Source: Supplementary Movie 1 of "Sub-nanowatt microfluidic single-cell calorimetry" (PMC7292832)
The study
The authors build a chip calorimeter, a thin parylene microfluidic channel suspended in vacuum with a Bi–Pt thermopile under it, to measure the heat given off by single cells of the ciliate Tetrahymena thermophila (strain SB210). These cells swim with cilia, so a way to control their position is needed.

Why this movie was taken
It concerns the magnetic method for controlling cell position. Cells were kept for 1 h with 40 nm iron oxide nanoparticles, which they take up. Two permanent magnets lie side by side in the sample stage, one with its north pole up and one with its south pole up. Light microscope view in colour, with no fluorescent marker; colours are not a readout. Single panel. Printed labels: "N" and "S" (magnet poles), "Interface" with an arrow (level where the magnets meet) and "Flow" with an upward arrow (direction of fluid). The paper uses a medium flow of 0.1 mm per s during measurements; the speed in this movie is not printed. The channel is 35 × 50 µm in cross-section. No clock or scale bar; frame interval not stated.

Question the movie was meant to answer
How do particle-loaded cells move, and where are they over time, relative to the flow and the magnet interface?

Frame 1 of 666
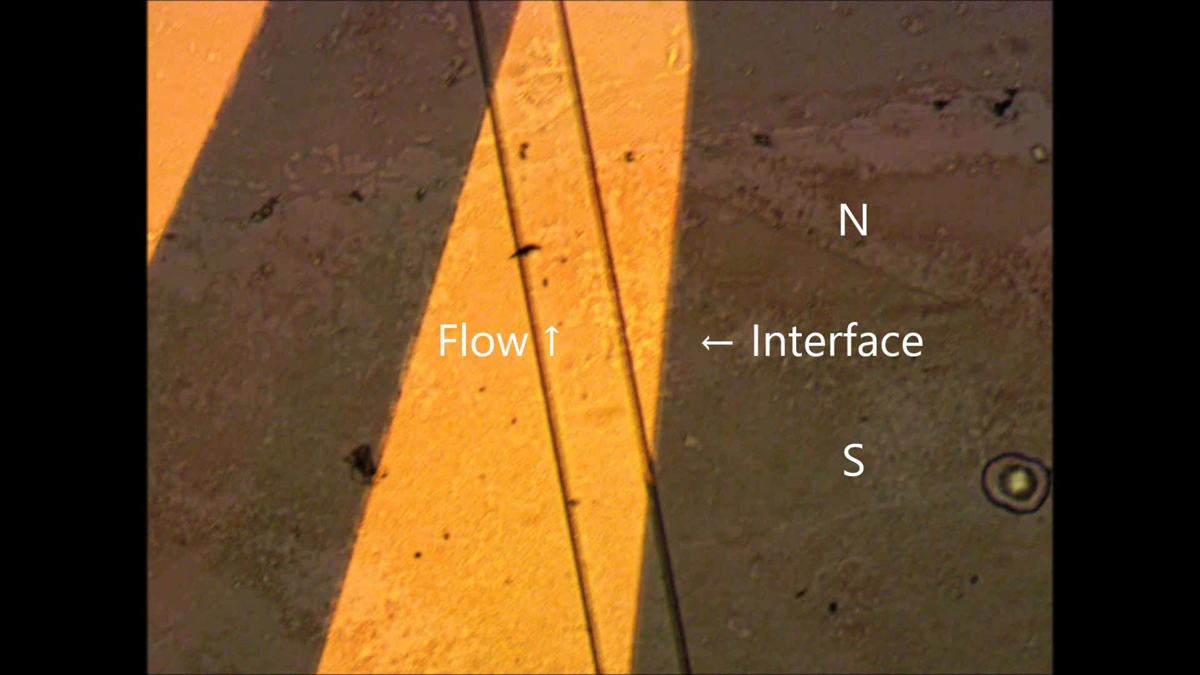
Tetrahymena thermophila is a single-celled ciliate, typically about 50 µm long and less than half as wide, so a 35 × 50 µm channel lets it pass with some room to the side but steers it mainly along the channel. Rows of beating cilia drive it, and in open water these cells are known to swim at roughly 400 to 500 µm per s, rolling about their long axis as they go (PMC5832702, PMC8531007). That would outpace the 0.1 mm per s flow used in the paper, so flow alone should not hold a cell in place. Its oral cilia also sweep particles into the mouth, where they are enclosed in food vacuoles. After an hour with iron oxide, the nanoparticles probably sit mostly in these vacuoles, making the cell's own cargo the magnetic handle.

The experiment sets three forces against each other: ciliary thrust, fluid drag from the S side toward the N side, and magnetic pull, which should be strongest where the field changes steeply, near the interface. A captured cell should stop or hover there; a weakly loaded one could swim or wash through.

At the start, no cell can be identified between the two channel walls, either at the interface or upstream. The few small dark specks are much smaller than a cell and are more likely debris, so trapping has not yet been shown.

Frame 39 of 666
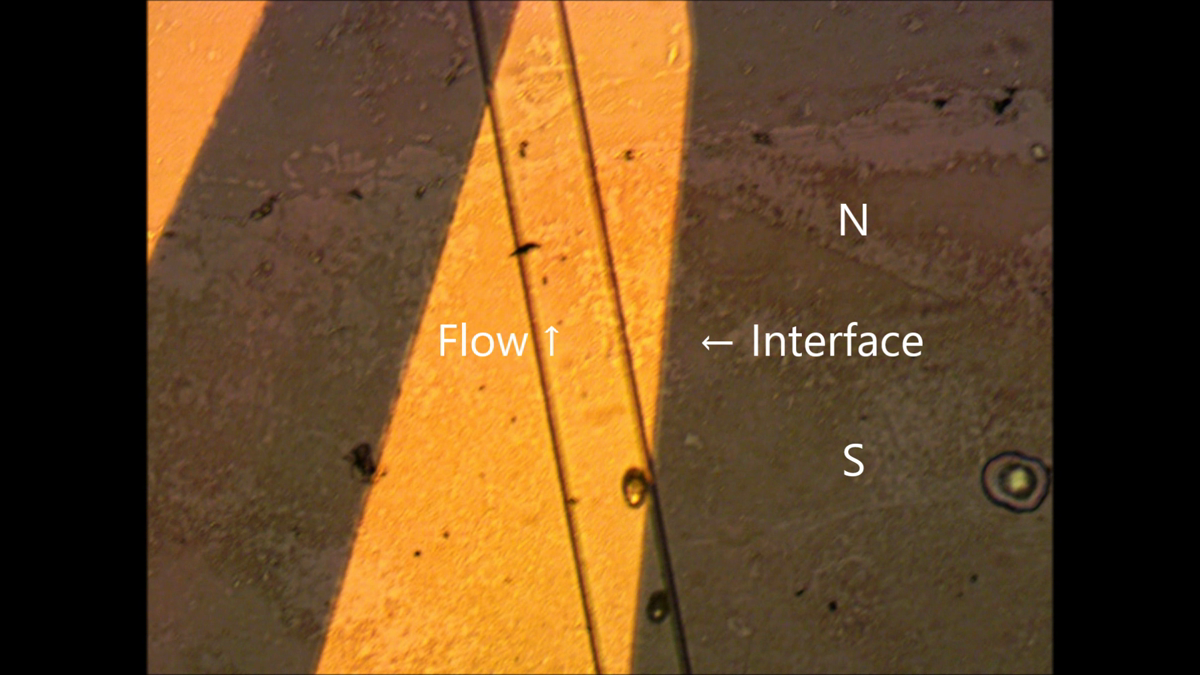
Two Tetrahymena cells enter from the S side and move with the flow toward the interface, and the first slows well before reaching it. The leading cell covers about two of its own lengths between early views, then only about half to one length in similar intervals. The second cell enters at about the leader's initial pace, so a general drop in flow is unlikely.

The similar entry speeds fit drag from the medium carrying both cells, though swimming with the flow could add to it. The leader's slowing could come from its cilia beginning to drive it against the flow, from contact with the side wall it follows, where flow is slower, or from magnetic pull on its ingested particles. Neither cell has stopped, so capture is still unproven. Each cell takes up only about a third of the channel width, so both have room to move sideways, yet both keep near the same wall.

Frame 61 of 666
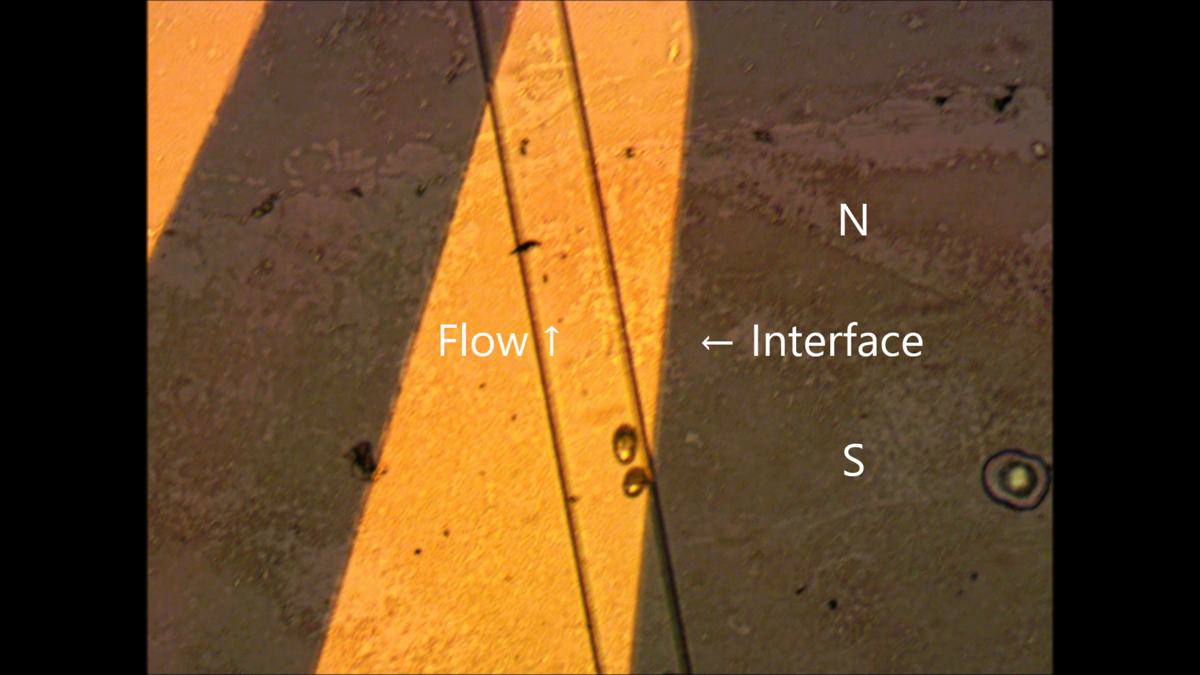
Both Tetrahymena cells keep drifting with the flow toward the interface, but each at its own pace, so the follower catches up. The leader creeps forward by only about one body length, while the smaller follower covers about four, slowing early and then moving steadily until the two nearly touch. The leader keeps creeping while the follower slows, which again argues against a drop in flow.

The follower passes the leader's earlier position beside the wall about one and a half times as fast as the leader did, so neither the wall nor the field at that spot alone sets the speed. The cells probably differ in their balance of drag, ciliary thrust and magnetic pull, perhaps through iron load. The follower also tilts toward the wall as it closes in, which could be steering by its cilia, passive turning in the flow gradient or magnetic torque.

Both remain upstream of the interface and still moving, so there is no trapping yet.

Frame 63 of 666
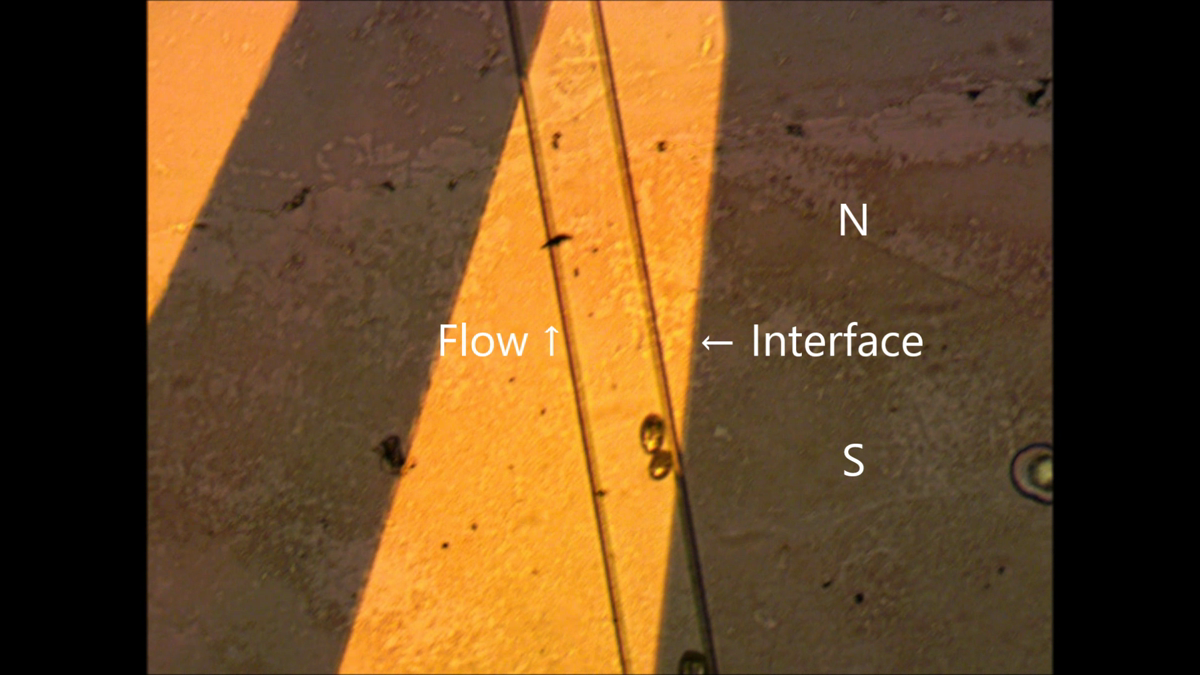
The follower catches up with the leader and touches it, while a third Tetrahymena enters from the S side near the same wall. The whole view shifts in this interval, so I judge motion against the channel: the leader creeps only about a tenth of its length, and the follower advances about a third of its own and moves slightly off the wall. Flow and swimming therefore still carry cells toward the interface.

The contact may simply be a faster cell running into a slower one ahead. Iron-loaded cells magnetized by the same field could also attract each other end to end, but the follower was already gaining ground, so the frames do not require this. Mating is unlikely, since cells of one strain normally share a mating type, and division is ruled out because the two arrived separately.

Three cells using the same side of the channel suggests a shared bias, perhaps from inflow or a sideways magnetic pull. All remain upstream, still not shown to be trapped.

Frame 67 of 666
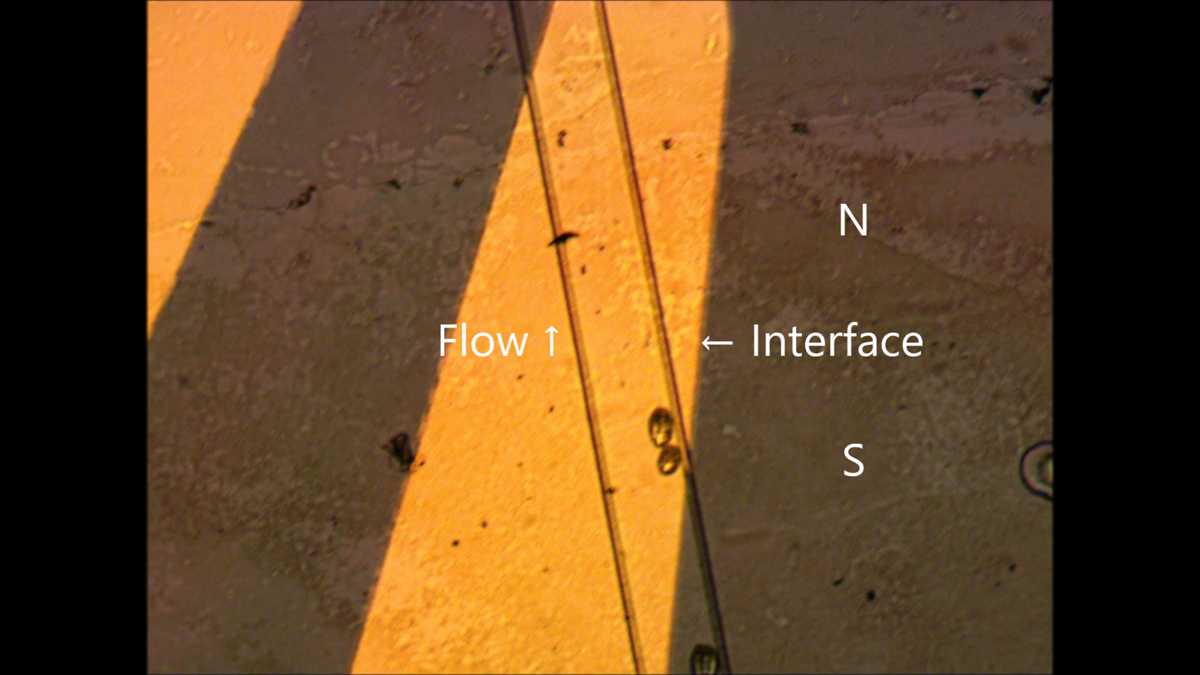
The two touching Tetrahymena stay together and creep toward the interface as a pair. Measured against the channel, because the view shifts again, each advances by less than a tenth of the leader's length. The follower no longer gains ground, so the leader now appears to set the pace. A cell pressing up from behind would behave this way, as would two iron-loaded cells attracting each other magnetically; a few frames of contact cannot separate these.

Neither cell visibly rolls: the bright and dark contents inside each keep the same arrangement. A free-swimming Tetrahymena rolls about its long axis as it advances (PMC8531007), so the lack of turning fits passive creeping better than vigorous swimming, though contact with the wall or a neighbour could also stop it rolling in so short a time.

The third cell, still only partly in view, also advances slightly. Half of this interval is a repeated picture, so it is too short to compare the third cell's pace with the pair's. All three remain on the S side, and nothing is held at the interface yet.

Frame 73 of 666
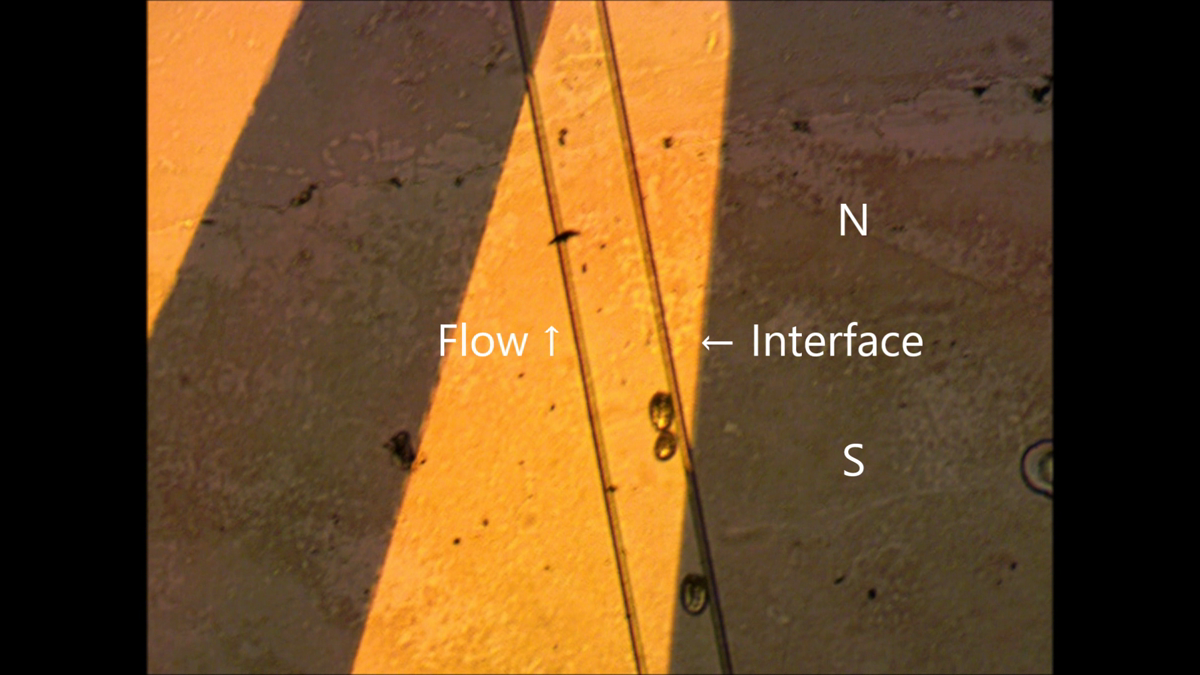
The third Tetrahymena moves toward the interface about four times faster than the touching pair, covering roughly one and a half of its own lengths while the pair advances less than half a leader's length. All three keep to the same wall, so the wall alone does not explain the difference. Cells further upstream seem to travel faster, as the first two did on arrival.

All three advance most in the same brief step, with the third still well ahead. The recording skips and repeats pictures in this part of the movie, so uneven frame timing explains this more simply than a flow pulse or simultaneous bursts of swimming.

A magnetic pull straight toward the interface should speed cells up, so the pair's creep needs resistance. Magnets beneath the channel probably also draw iron-loaded cells onto the floor, where flow is slower and contact adds friction; swimming upstream would also fit. The pair stays in contact, less than two leader lengths short of the interface and still not stopped.

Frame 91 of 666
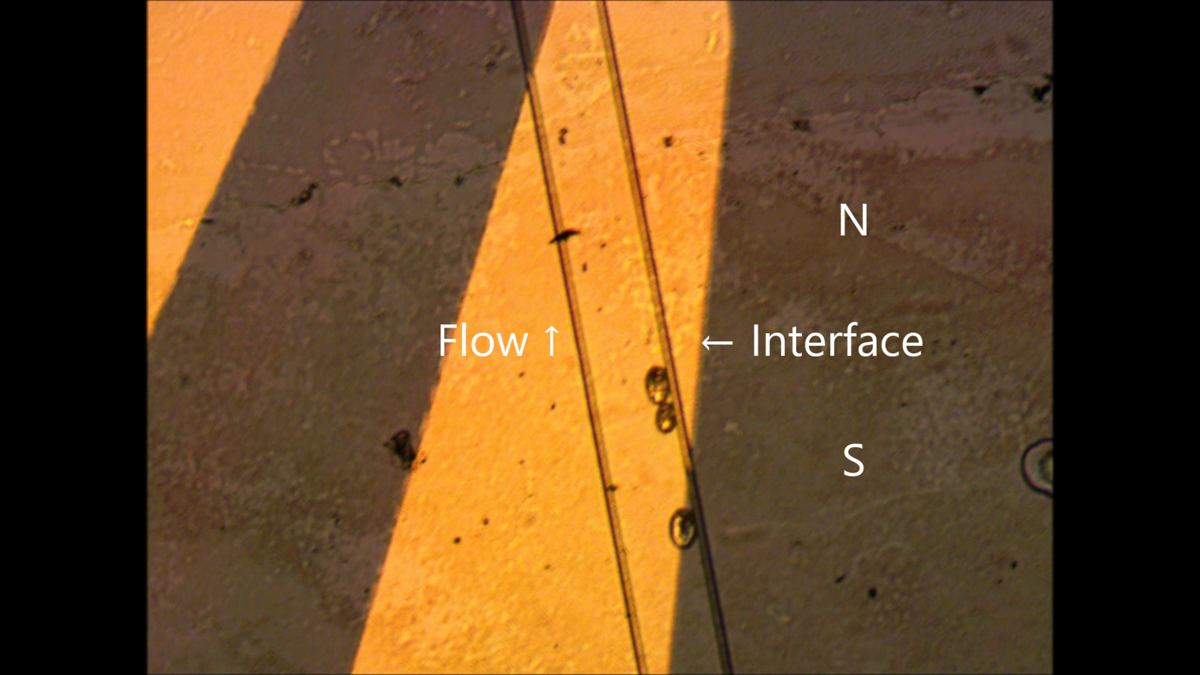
The touching Tetrahymena prove not to be firmly joined: the leader edges forward by about a fifth of its length while the follower hardly moves, opening a narrow gap that the follower then closes. The leader therefore advances without being pushed. Its resistance and the follower's must be at least partly separate, and any magnetic attraction between their iron loads is too weak to keep them together.

The third cell first nearly stalls, moving slightly less than the pair, then surges more than a body length while the pair creeps on. A flow pulse or uneven frame timing should affect all three, so this surge belongs to that cell and weakens my earlier idea of a shared cause. Probably its cilia changed thrust or direction, or it came free of wall or floor friction and the flow carried it.

The leader's front is now roughly half a body length short of the interface. It shows no acceleration toward it and has not stopped, so capture remains unproven.

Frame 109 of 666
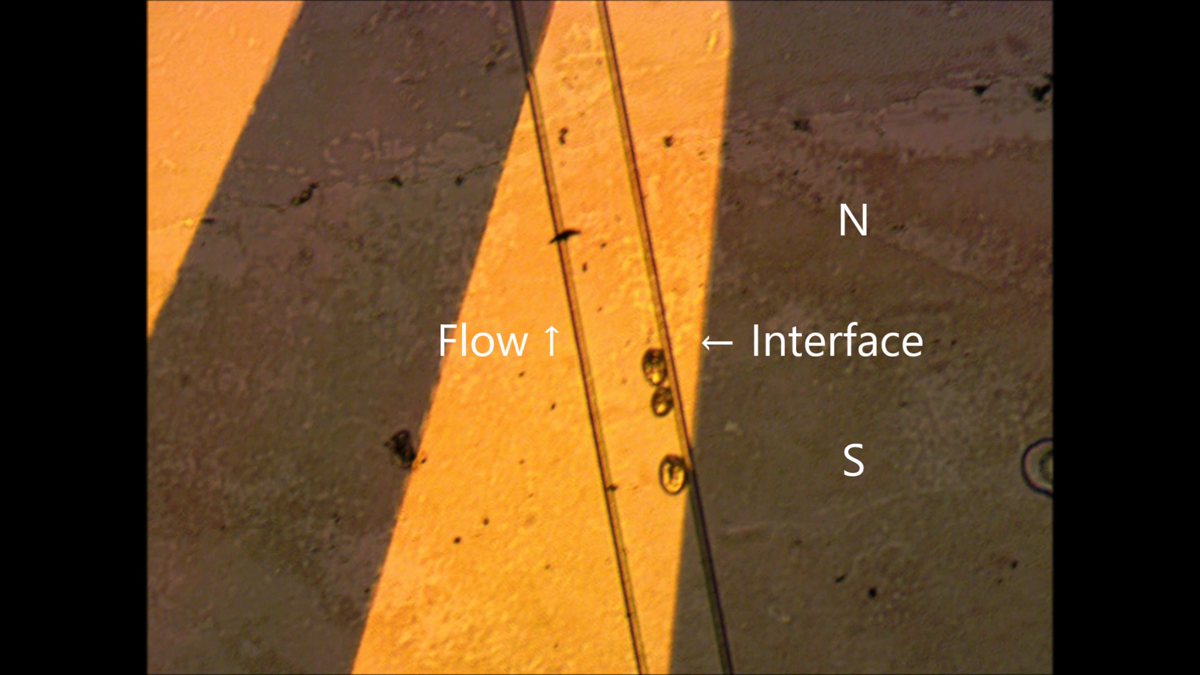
The magnetic field still neither speeds nor stops the leading Tetrahymena as it reaches the interface: its front is now almost level with it, although its body still lies on the S side. It advances only about 0.4 of a body length, and the follower keeps pace in contact or nearly so.

The third cell covers about one and a quarter of its own lengths along the same wall, shortening the gap to the pair by about a third. All three appear to pause together once, but the picture itself is repeated there, so this is no sign of a flow fluctuation. Otherwise the third cell keeps moving throughout, a little unevenly.

Overall the third cell remains roughly three times faster than the pair, although it moves along the same wall in the same flow. One possibility is that magnetic drag onto the floor grows toward the interface; lighter iron loading or different swimming would also fit. Whether the leader holds here or crosses will be more telling.

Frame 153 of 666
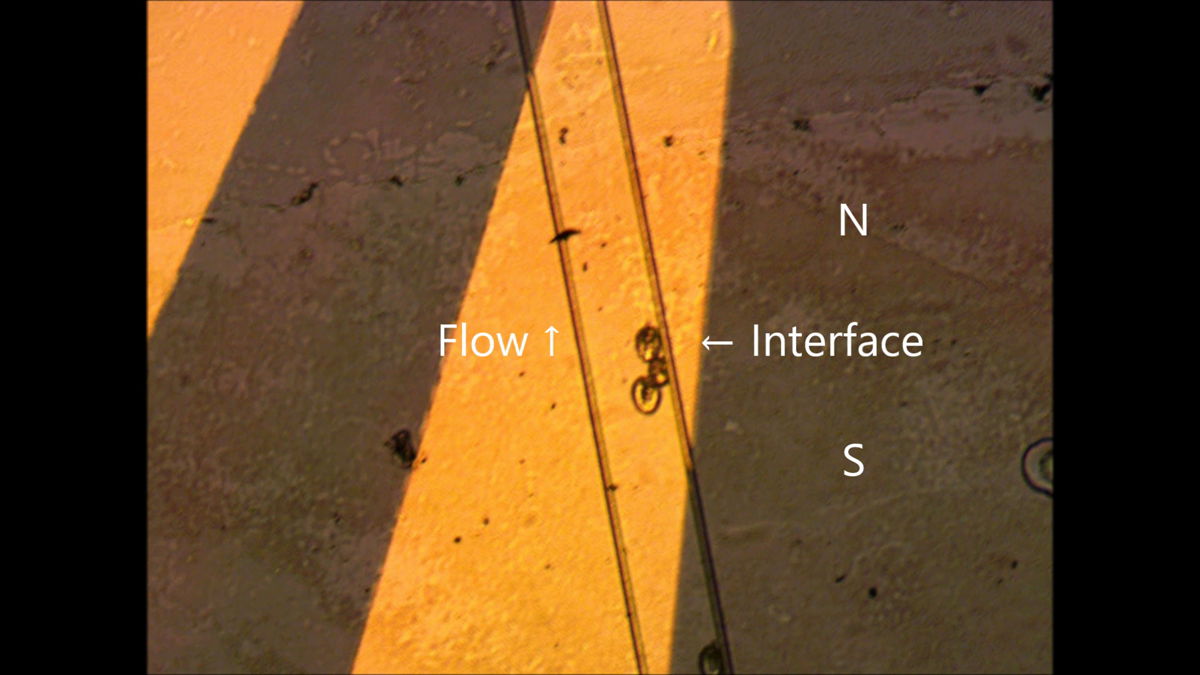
The leading Tetrahymena now straddles the interface after slowing gradually, without a sudden stop, and its near-standstill is the first behaviour that looks like magnetic holding. It advances about half its length in all, its pace falling to roughly half of what it was on reaching the interface. Flow has not failed: small particles that appear late in the interval still drift toward the N side at about one leader length every six frames, some fifteen times faster than the leader. Something must therefore hold the cell against the fluid. Magnetic pull on its ingested iron would do so beyond the interface, but the slowing began well upstream, so wall or floor friction or upstream swimming probably contributes.

The third cell runs about a body length into the pair, crossing a stretch where they crept, then slows on contact. This weakens my idea that magnetic drag toward the interface sets every cell's pace. It then keeps closing on the leader, and the row buckles: the third cell swings off the wall while the small middle cell is crowded against it. Drag or ciliary thrust from behind probably compresses the row, outweighing any end-to-end magnetic alignment.

A fourth cell is entering from the S side.

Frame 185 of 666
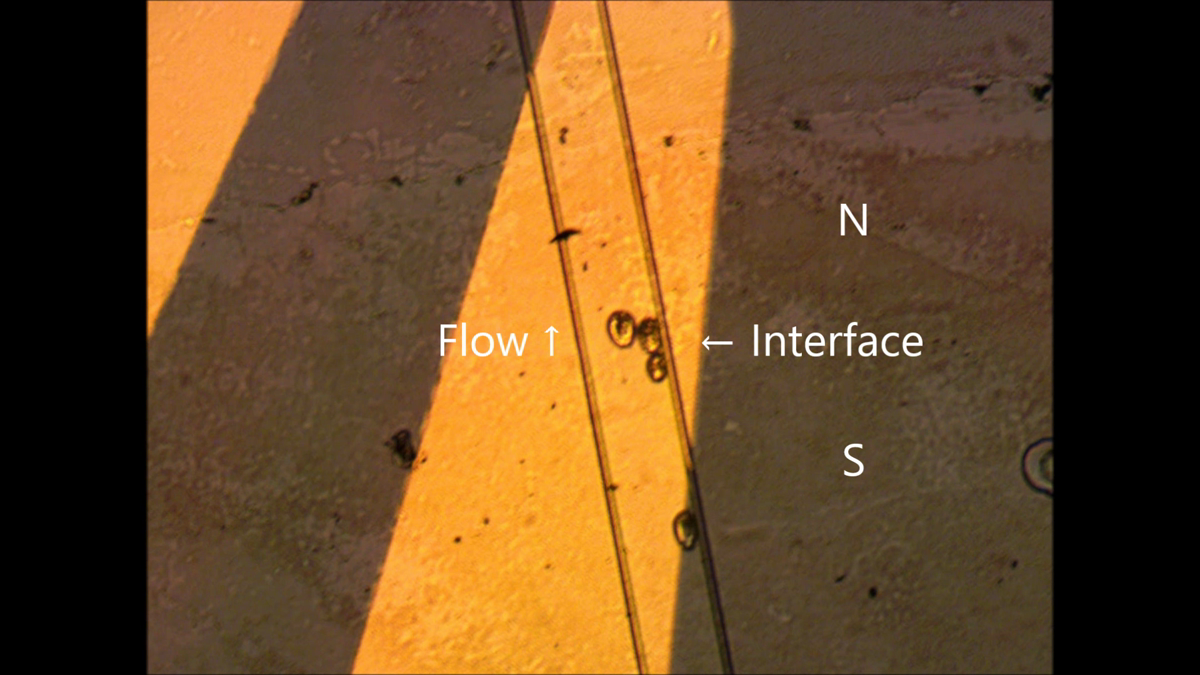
The third Tetrahymena swings around the other two and becomes the first cell whose centre is clearly past the interface. Off the wall it probably meets faster flow: it passes the small cell, draws abreast of the leader, then edges ahead, still close against it. The leader and small cell advance only about a fifth of their lengths and almost stop, which strengthens the case for magnetic holding, though wall friction could also hold them.

Iron-loaded cells lined up by a field along the channel should favour end-to-end contact, so this side-by-side packing suggests that flow, swimming and crowding outweigh such attraction.

The third cell's biggest advance coincides with a rapid approach by the distant fourth cell, but no flow pulse is needed: small particles drift past at a steady pace throughout, apart from repeated pictures. The fourth arrives at about the particles' own speed, as a passively carried cell would, then falls behind them while still well upstream. The third likewise slows once abreast of the leader. It has passed the interface without being stopped there; its iron load may be lower, or its balance point may lie farther downstream.

